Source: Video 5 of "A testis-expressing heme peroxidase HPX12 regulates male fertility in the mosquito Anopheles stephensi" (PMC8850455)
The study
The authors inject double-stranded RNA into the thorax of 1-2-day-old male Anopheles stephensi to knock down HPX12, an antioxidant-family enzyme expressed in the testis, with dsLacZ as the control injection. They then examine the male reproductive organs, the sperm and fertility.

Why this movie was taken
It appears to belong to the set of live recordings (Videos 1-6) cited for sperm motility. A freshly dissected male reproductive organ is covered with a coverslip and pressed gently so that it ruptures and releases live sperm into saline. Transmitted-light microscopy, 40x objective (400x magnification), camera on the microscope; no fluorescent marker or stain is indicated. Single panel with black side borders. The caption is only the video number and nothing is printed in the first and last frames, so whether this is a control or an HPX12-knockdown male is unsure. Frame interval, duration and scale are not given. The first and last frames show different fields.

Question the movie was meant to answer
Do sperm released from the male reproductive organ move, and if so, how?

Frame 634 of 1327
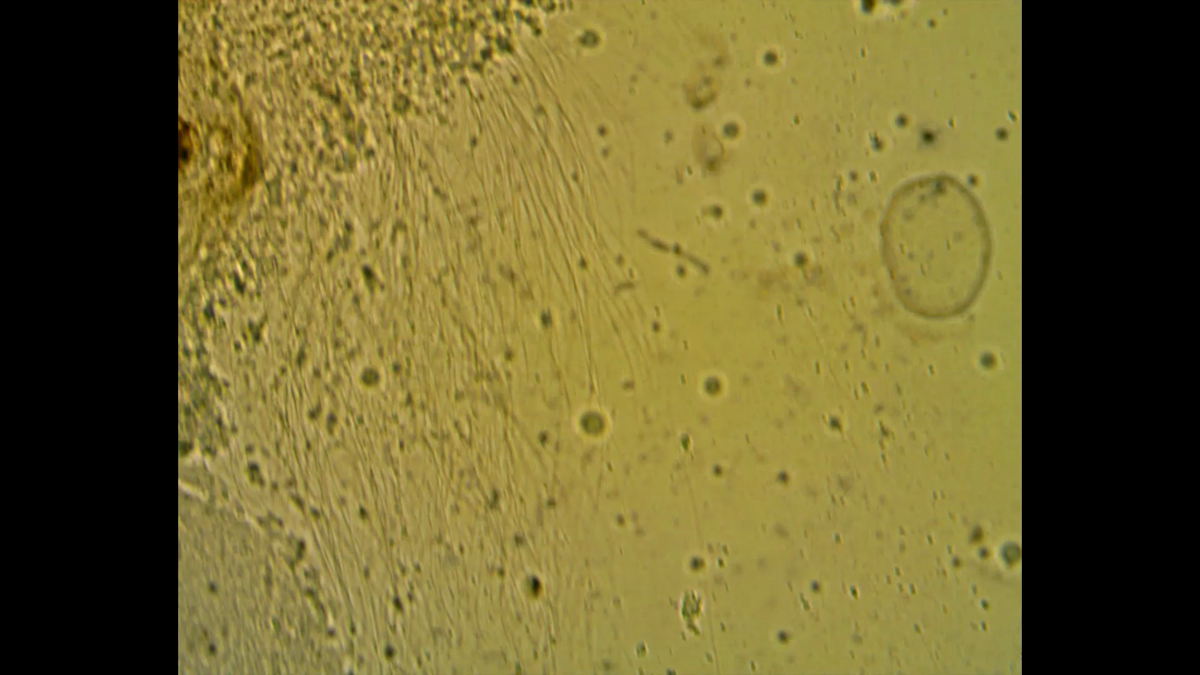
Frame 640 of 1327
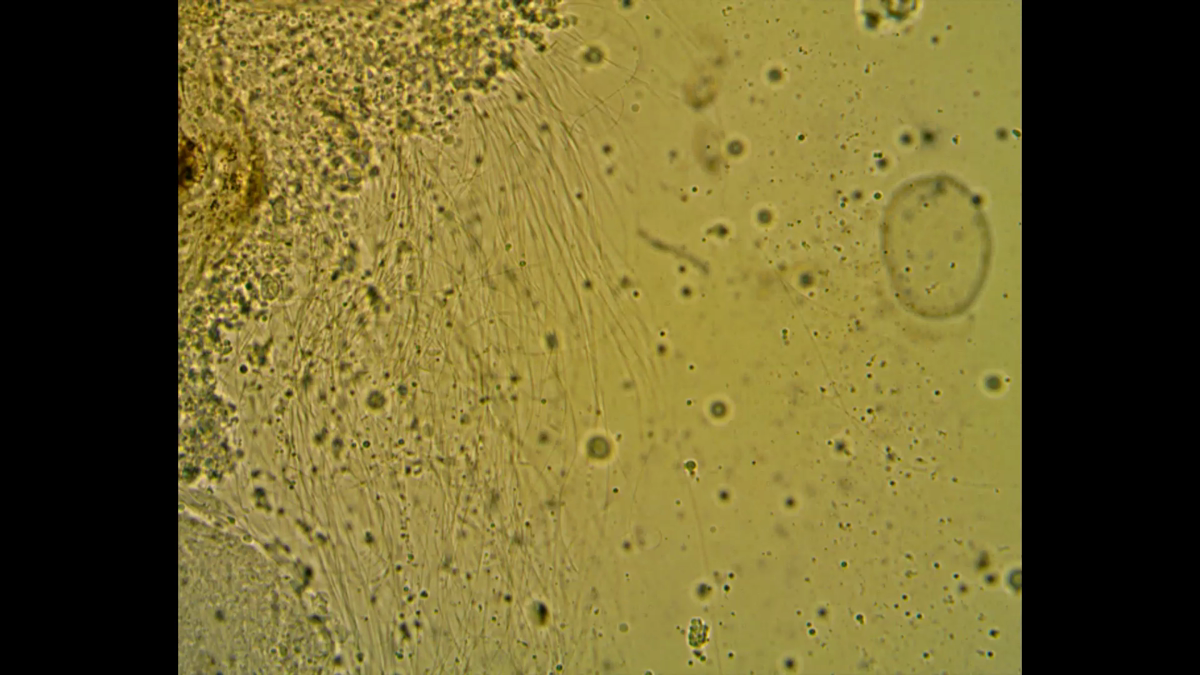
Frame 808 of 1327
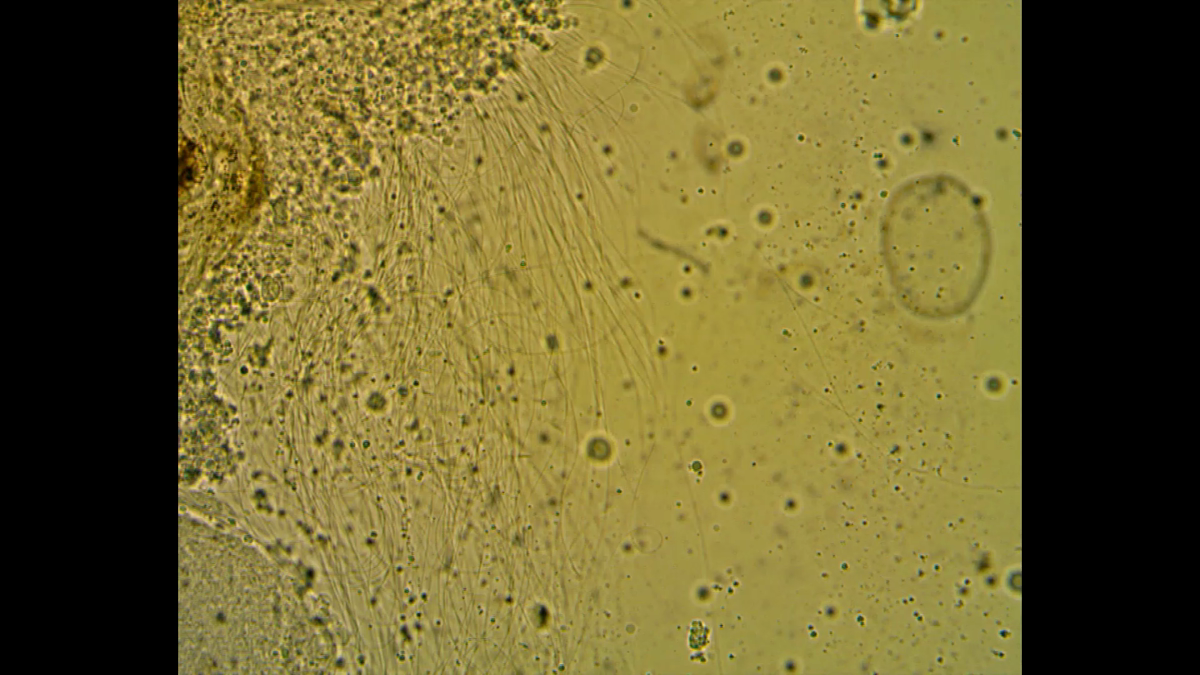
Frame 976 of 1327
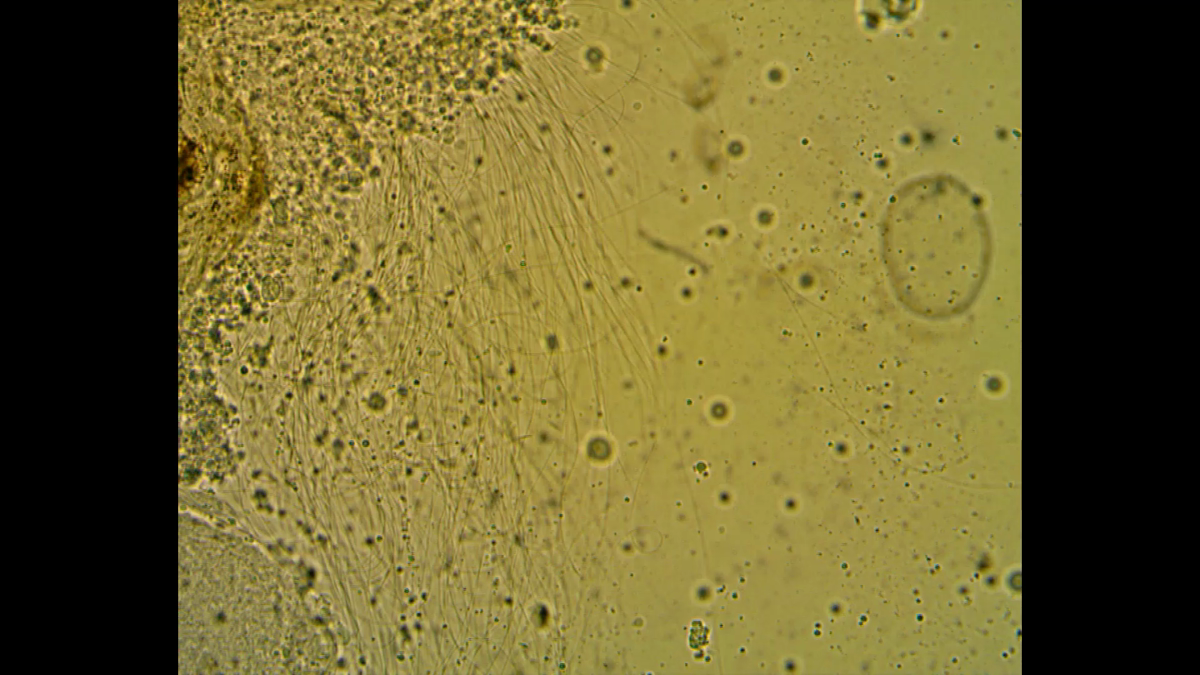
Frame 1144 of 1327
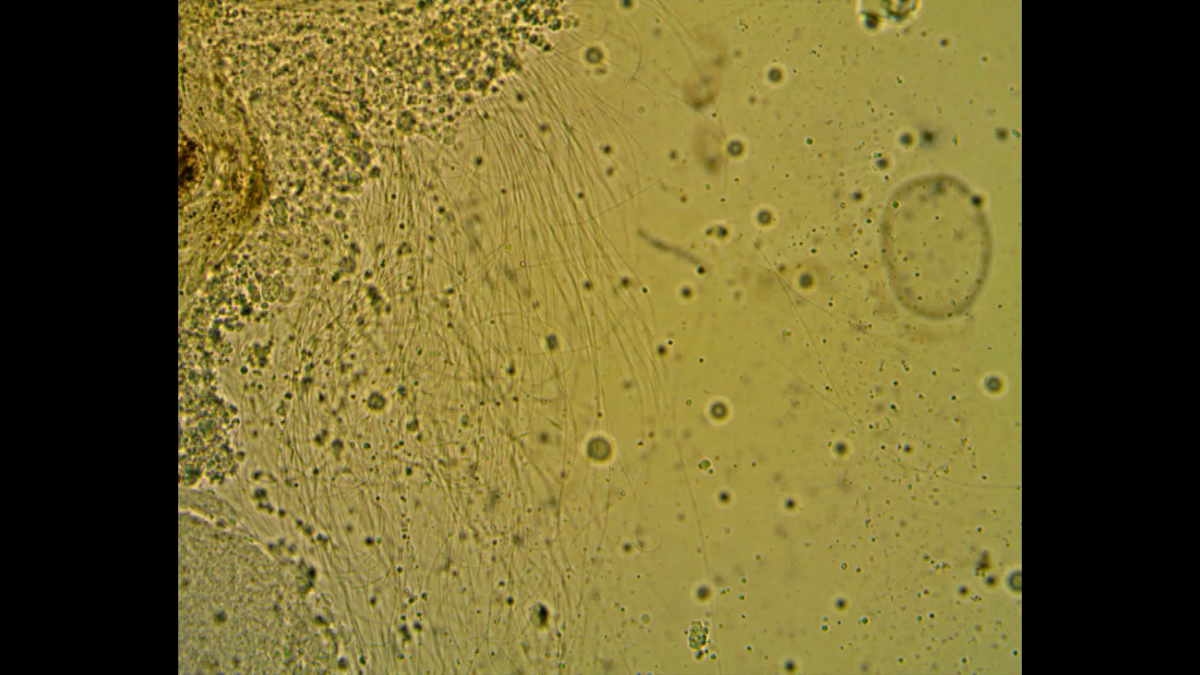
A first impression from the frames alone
A thread moves across the sheaf instead of along it and emerges into saline. Seen: a thread tip advances across the parallel tails and then projects beyond them, while free droplets and most tails stay put and no stage or focus change occurs. Inference: a beating sperm works free and pushes through gaps. Parallel neighbours would be expected to guide a swimmer lengthwise, so the crosswise route is unexplained. Elastic recoil of a tail released from a snag is a serious alternative to swimming.

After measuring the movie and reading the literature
A folded sperm unfolds across its neighbours
In one event in one squashed mosquito reproductive organ, a folded sperm tail pushes a U-shaped bend sideways through a sheet of parallel tails, then straightens into open fluid and slowly comes to rest; whether it swam or sprang out was not settled.

What could not be tested comes first. Nothing here separates a beating sperm from a springing one directly: a new image comes about every six file frames, there is no time or length scale, and no head label. The claim rests on one event in one of six movies.

Mosquito sperm are long threads, and in this squash many lie side by side as a sheaf. The first reader saw one thread cross the sheaf and project into saline around frames 868-910. That is real. The field is stationary, and outside x=600 the thread's track was empty beforehand and fills in order.

Subtracting earlier and later images changes what is seen to cross. Between 880 and 892 the leading part is a U-shaped fold, not a tip. One limb hardly moves; the other, ending in a small curl, is drawn after it. The fold is near x=588, 617 and 638 in successive new images, then opens, the end reaching 649 and 657. The outermost strand bows outward at 892 and returns, so contact is likely.

The reader asked whether a thread was already there before 868. Bent and looped threads were, in view at the inner edge. That the crosser is one of them is inferred, since it could not be followed singly through the tangle. If so, the crosswise route is no puzzle: it was already folded at the inner edge.

For a live sperm: the inner edge changes by about 1.0 unit per image from 700 to 868, against about 0.25 in open saline, then drops to 0.16 as the thread leaves, while the outer zone rises from 0.10 to 0.82. Against it: the front slows steadily once clear; sway decays from 5.8 to 1.3 px per image; strands shift permanently, some before the fold is visible there; the sheaf control also rises during the event, to 0.39; and inner-edge change later climbs back to 0.30-0.36, probably through whole-field disturbances. I put active bending ending in partly elastic unfolding at about 55%, mainly passive recoil at 28%, and movement of the surroundings at 13%.

No sideways emergence was found in five other movies, though only stationary stretches were mapped. Looping, moving threads were clear in one, Video 3.

The paper's text, Figs 3 and 4 and supplement report motility in general, not this event. Large bends are known in Culex sperm, and beating after tearing the seminal vesicle in Drosophila. What is left as new is the fold-led shape of one escape. It is best read as ordinary behaviour of an entangled long sperm.

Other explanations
(1) Mainly passive recoil of a snagged thread: about 28%. For: slowing after exit, decaying sway, permanent strand shifts, no resolved wave. Against: long earlier back-and-forth bending at the same place, and a speed that appears to peak mid-way, though the early positions are uncertain.
(2) Carried or pushed by neighbouring tails or by settling of the preparation: about 13%. For: strands at x 540-600 move at 844-868, before the fold is visible there; the sheaf control doubles to 0.39 during the event; droplets outside drift. Against: the thread moves far more than its neighbours, and the sheaf then goes quiet at 0.14.
(3) Ordinary head- or tail-first swimming through the sheaf: about 3%. Against: a fold leads from 880 to 892.
(4) Depth change revealing a thread already lying there: about 1%. Against: outside x 600 the track is empty beforehand and fills in order, and fixed objects keep their focus.

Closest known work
Nearest opened: PMC8850455, the source. Same movie set; reports motile, curved sperm and mean speed. Left over: the fold-led sideways unfolding of one sperm, with its shape and sequence.
PMC9934393 (opened passages): Culex sperm, 9+9+1 axoneme and a double waveform with a small wave on a large one. Same kind of cell with large bends; no entangled unfolding in the passages read.
PMC10786823 (opened passages): Drosophila tails beat after seminal vesicles are torn open. Similar preparation; no fold-led crossing in the passages read.
PMC3098850 (opened passages): Drosophila sperm travel tail-first in the female tract. Relevant to which end leads; different organ.
PMC3966874 (abstract only): ant sperm bundles held at the heads.
Eight openings-only searches would not exclude a description in full text or in older, closed literature.

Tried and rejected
Whole-movie standard-deviation map: dominated by drifting droplets. An apparent second crossing at 826-832: the thread was already there from about 676. Automatic front position inside x 600: unreliable because strands shift together and some bins were dark beforehand. The 646-700 activity: inflated by whole-sheaf motion. Spikes every 30 frames are keyframes; rises near 1040 and after 1186 occur in control zones too or precede stage movement. Odd-numbered videos as controls: moving threads in Videos 3 and 5 and none evident in 2, 4 and 6 would fit, but Video 1 is ambiguous and no text assigns the files, so no conclusion about HPX12 is drawn.

